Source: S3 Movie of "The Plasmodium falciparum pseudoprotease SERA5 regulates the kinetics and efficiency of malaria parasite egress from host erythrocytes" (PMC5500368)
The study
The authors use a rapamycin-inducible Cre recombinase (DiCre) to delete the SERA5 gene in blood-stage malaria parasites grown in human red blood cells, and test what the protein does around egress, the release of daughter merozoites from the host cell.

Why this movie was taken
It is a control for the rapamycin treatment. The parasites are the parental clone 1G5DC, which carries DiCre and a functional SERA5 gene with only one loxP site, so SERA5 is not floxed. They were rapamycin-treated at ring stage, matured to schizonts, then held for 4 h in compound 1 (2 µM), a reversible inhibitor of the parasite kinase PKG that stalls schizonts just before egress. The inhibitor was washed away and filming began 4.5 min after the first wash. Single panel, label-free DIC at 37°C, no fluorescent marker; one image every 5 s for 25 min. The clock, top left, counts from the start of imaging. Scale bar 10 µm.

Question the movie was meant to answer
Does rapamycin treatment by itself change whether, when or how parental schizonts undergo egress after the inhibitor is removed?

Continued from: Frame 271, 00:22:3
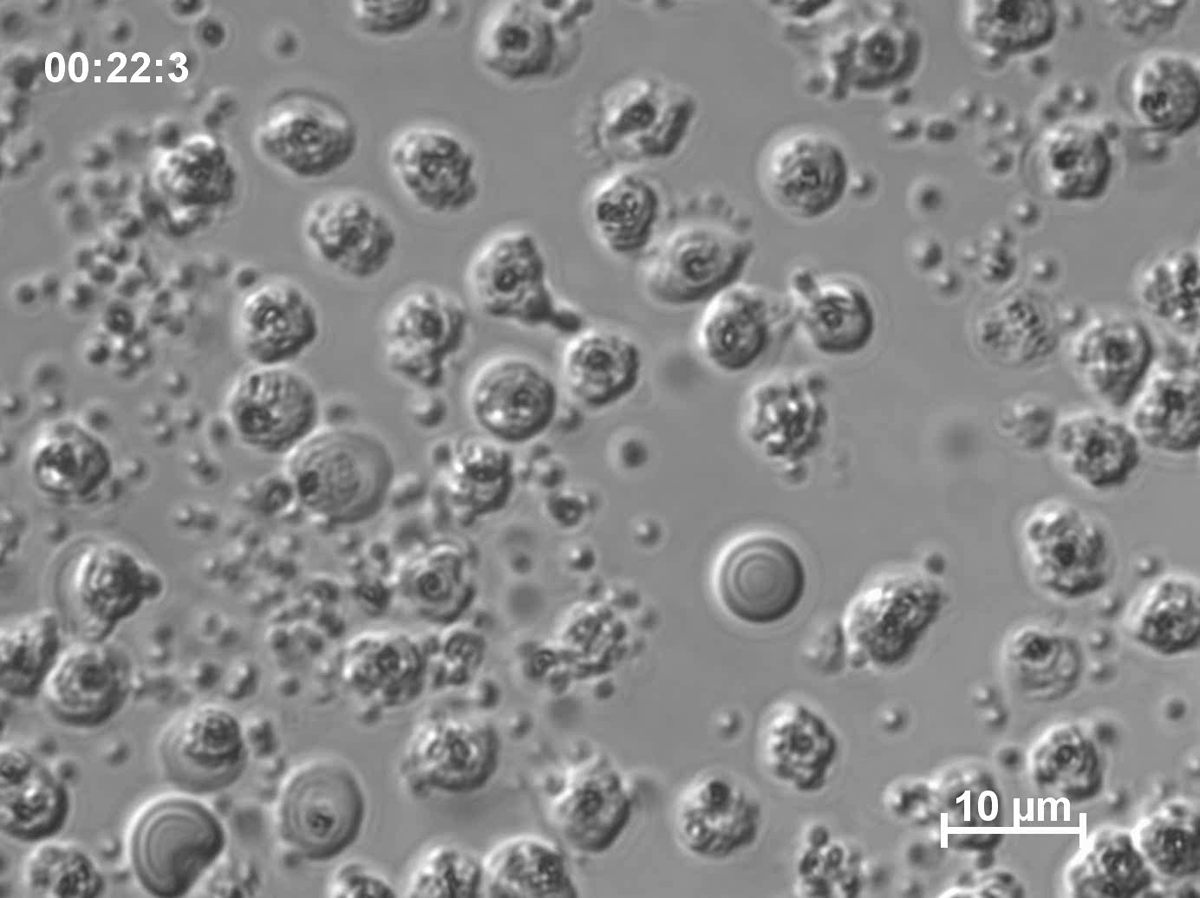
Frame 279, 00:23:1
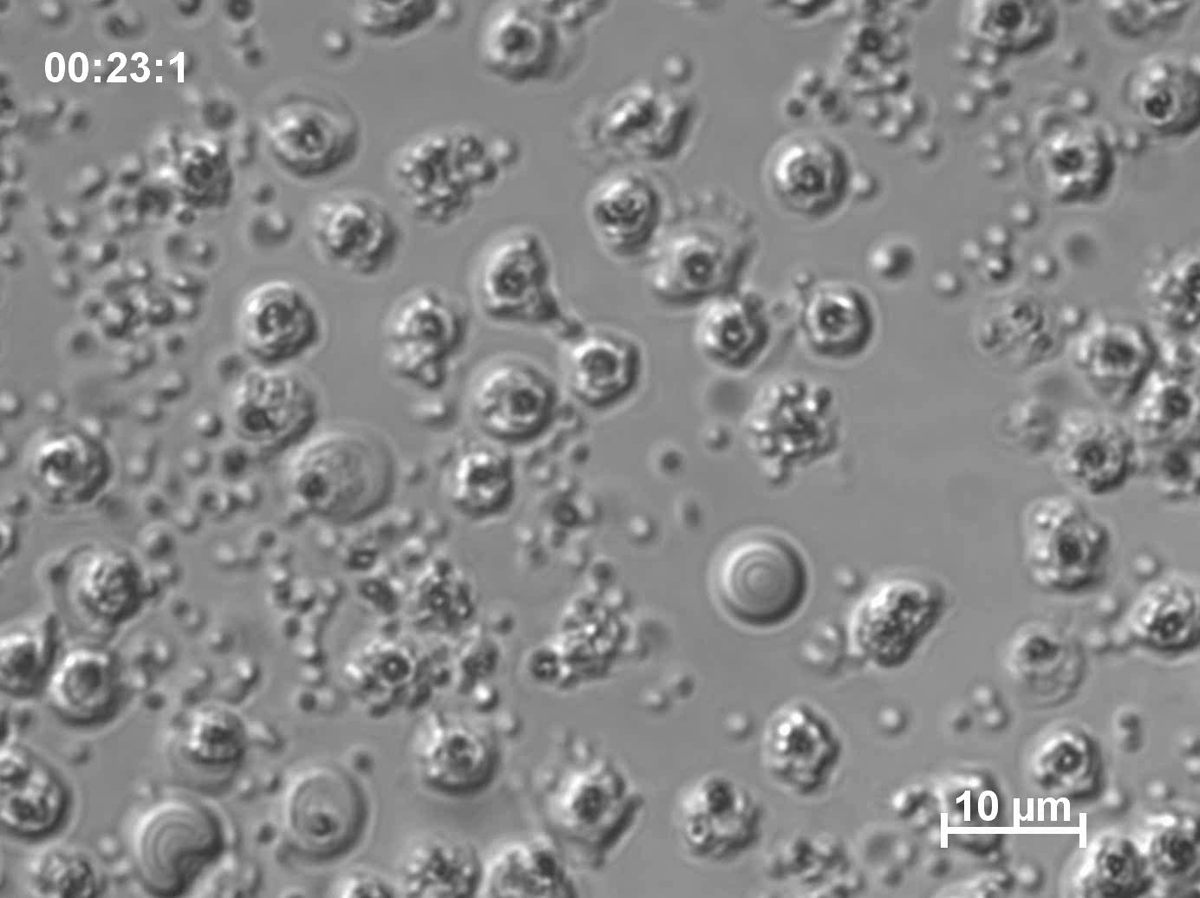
The egress burst continues: at least four more schizonts open within about 40 s, reaching nearly 28 min after the first wash, but they disperse differently. Near the top, the schizont with host beads along its margin stays compact until almost 23 min on the clock, then spills a stream of merozoites within about 10 s, leaving a dark core. Its host crescent had beaded more than 9 min earlier, so that break-up did not itself free the merozoites. The upper-left schizont and a round one among the lower-left clusters become lobed and then open clusters at about 22.7 min, and their merozoites stay close together. One at the lower edge loosens last. The open schizont below the central cells still holds its merozoites together about a minute after its outline failed. Opening and dispersal are therefore separable: stored membrane tension probably drives the fast scatter, while residual membrane or adhesion could hold the slower clusters together.

The central parasite bordered by host beads stays compact, although its beads look fainter, partly from a focus shift. Merozoites still gather around the large infected cell without visible entry. Both fast and slow release occur in these rapamycin-treated, SERA5-positive parasites, so incomplete dispersal alone would not indicate SERA5 loss.

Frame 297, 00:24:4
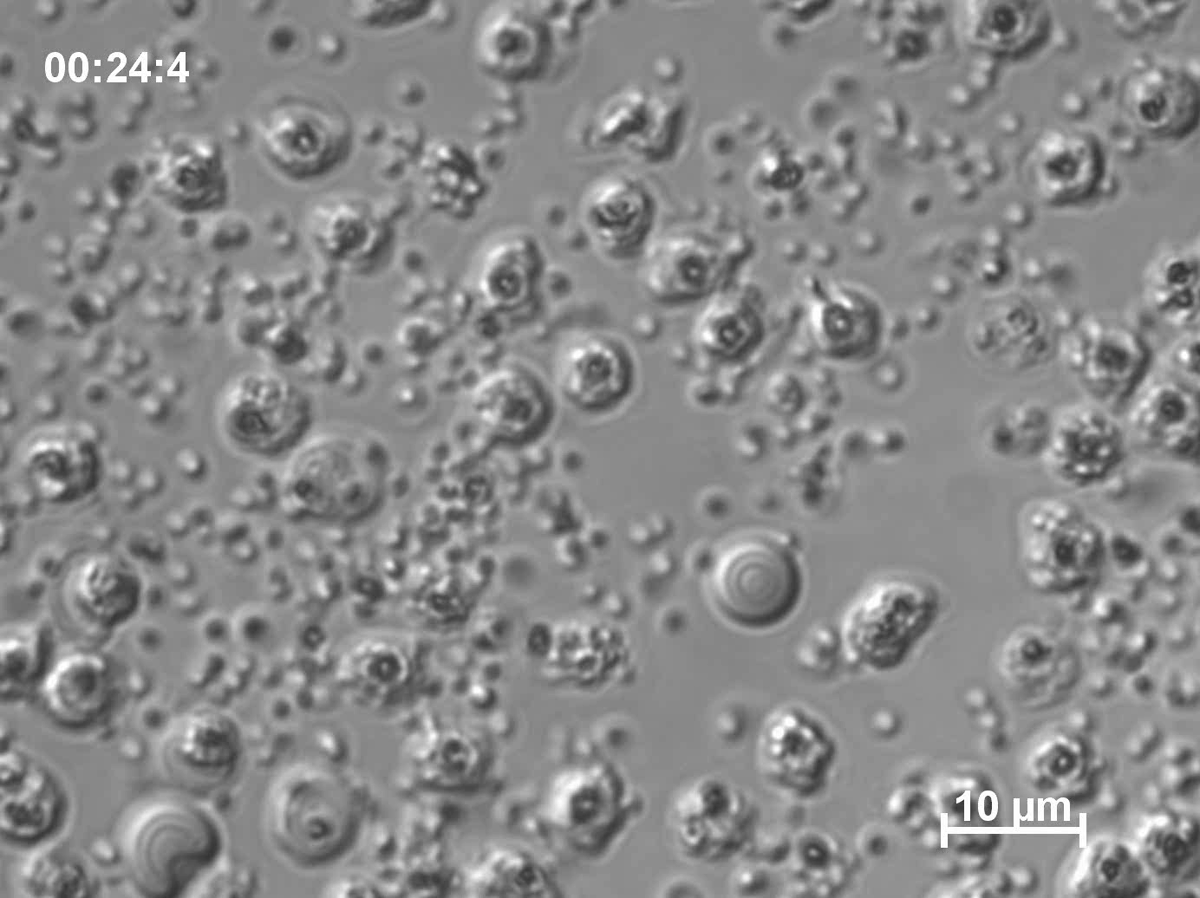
Egress is at its most frequent so far: at least five more schizonts release merozoites, one of them near the right edge, by about 29 min after the first wash. A compact left-hand schizont empties within about 15 s, leaving a dark core that is probably the haemozoin-containing residual body. The round schizont to the right of the host-beaded central parasite keeps its smooth outline until about 23.9 min on the clock, then opens and scatters just as quickly. By contrast, a lobed schizont loosens before dispersing. The open cluster below the central cells scatters suddenly at about 23.7 min, some 85 s after it opened, so loosening and dispersal can be successive stages, whereas the upper-left cluster remains slow to separate.

The large infected red cell briefly becomes oval, and dark bodies appear over it as merozoites crowd around. Merozoite contact can deform red cells, but bodies lying above it are equally plausible, and I cannot trace entry. This continuing wave further argues that rapamycin alone does not block release.

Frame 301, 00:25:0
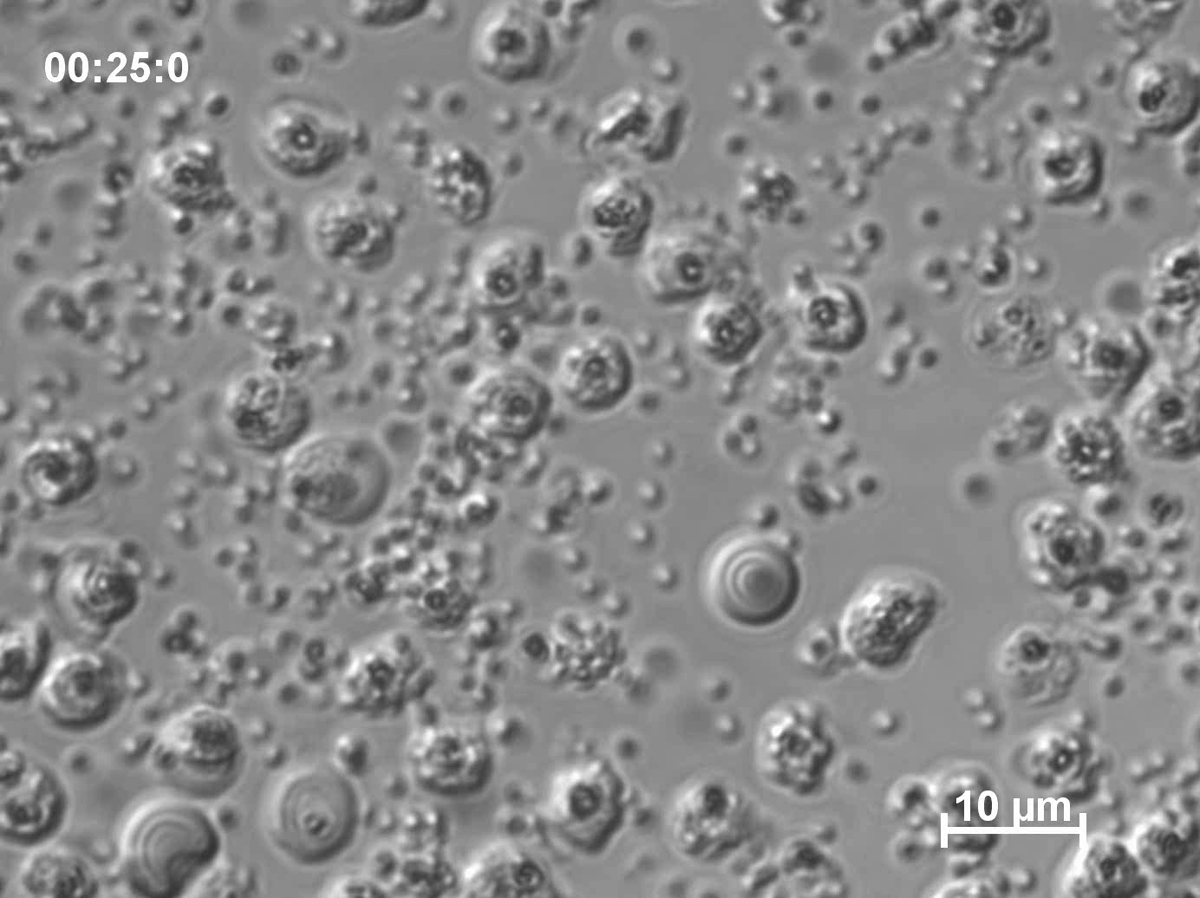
The egress wave is still unfinished as filming ends, about 29.5 min after the first wash. No intact schizont clearly bursts in these last 20 s, too short a gap to show that the wave is slowing. Two parasites, one in the upper left and one among the lower-left clusters, turn more granular and may be loosening, though rolling would look similar. Many others stay compact around their haemozoin, probably because they differ in maturity or in recovery from PKG block.

Free merozoites keep shifting in loose groups around the large infected cell. That cell is round again, and the dark bodies over it change position every few seconds, which favours merozoites passing above or below it rather than entry.

Overall, rapamycin-treated parasites with functional SERA5 waited, ruptured abruptly and mostly dispersed their merozoites, so rapamycin did not block egress. Whether it subtly shifts timing or completeness needs an untreated comparison, which this movie lacks.

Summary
Mature schizonts hold merozoites around haemozoin inside two membranes, the vacuole membrane and the red cell membrane. From other work, removing the PKG inhibitor restores PKG activity, which triggers SUB1 discharge and cleavage of substrates including SERA5 and SERA6. The vacuole membrane then ruptures, the red cell membrane becomes porous, and SERA6 cuts the host spectrin cytoskeleton so that it bursts (PMC8167364). Label-free DIC shows only the late structural results.

The cohort stayed enclosed for about 11.3 min of filming (nearly 16 min after the first wash), while cells rolled and debris drifted. The first schizont became lobed at about 11.3 min on the clock, burst at 11.8 and had scattered by 12.2. Two more followed at 15.7 and 16.4 min, and from 18 min egress became a wave, first mainly on the left, then across the field. Several schizonts rounded or lost their host crescent beforehand. Opening typically took 5 to 10 s after minutes of waiting, probably reflecting sudden membrane failure. By 25 min at least 24 of about 60 schizonts had opened, yet many parasites remained compact. I saw no convincing invasion.

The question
Partly answered. Rapamycin-treated parental schizonts did egress after washout: they are enclosed at 00:00:0, 00:03:0 and 00:09:3, widely releasing merozoites at 00:20:2, and surrounded by free merozoites at 00:25:0. Rapamycin therefore does not block egress, and most opened schizonts dispersed their merozoites, although some clusters separated slowly or not at all. No premature release was visible among the schizonts I followed.

This movie has no untreated comparison and ends with the wave unfinished, so alone it cannot show whether rapamycin shifts timing, synchrony or completeness. The paper's S7 Movie, a mock-treated control of another clone released from the same inhibitor, shows its first clear burst at about 12 min, much like the 11.8 min here. In the SERA5-null clone of S4 Movie (released from compound 2), merozoite clusters appear within about 5 min and many are still clumped at 25 min. Rapamycin alone reproduces neither that early opening nor that widespread clumping, although clones, inhibitors and single fields limit the comparison.

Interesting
1. Some host crescents broke into beads while the parasite stayed compact. Two such cells later released merozoites, about 6.5 and 9.5 min after beading; two central ones had not by the end. Host membrane vesiculation may therefore be an early, separate step. Other work describes shrinkage of host cytoplasm and poration in a 'flower' stage lasting about 7 min (PMC3564835). I am confident of the order, less of the cause. Labelling the host membrane, spectrin and vacuole membrane separately would show which fails first.

2. Early in the wave, five schizonts in the lower-left group opened in succession between about 18.0 and 20.3 min. Proteases or mechanical contact from a bursting cell might hasten rupture, but shared maturity or uneven inhibitor removal is as likely, and other cells among them stayed closed. My confidence is low. Spatial statistics over many fields, sparse versus dense plating, and perfusion washout would separate these.

3. Some schizonts scattered within 10 to 15 s, one held together for about 85 s before scattering at once, and one lower-left ball of merozoites stayed together for about 6 min, to the end. Residual membrane or merozoite adhesion could hold these together. I am fairly confident of the difference, not of its cause. Membrane dyes, protease inhibitors and gentle flow over opened clusters would test it.

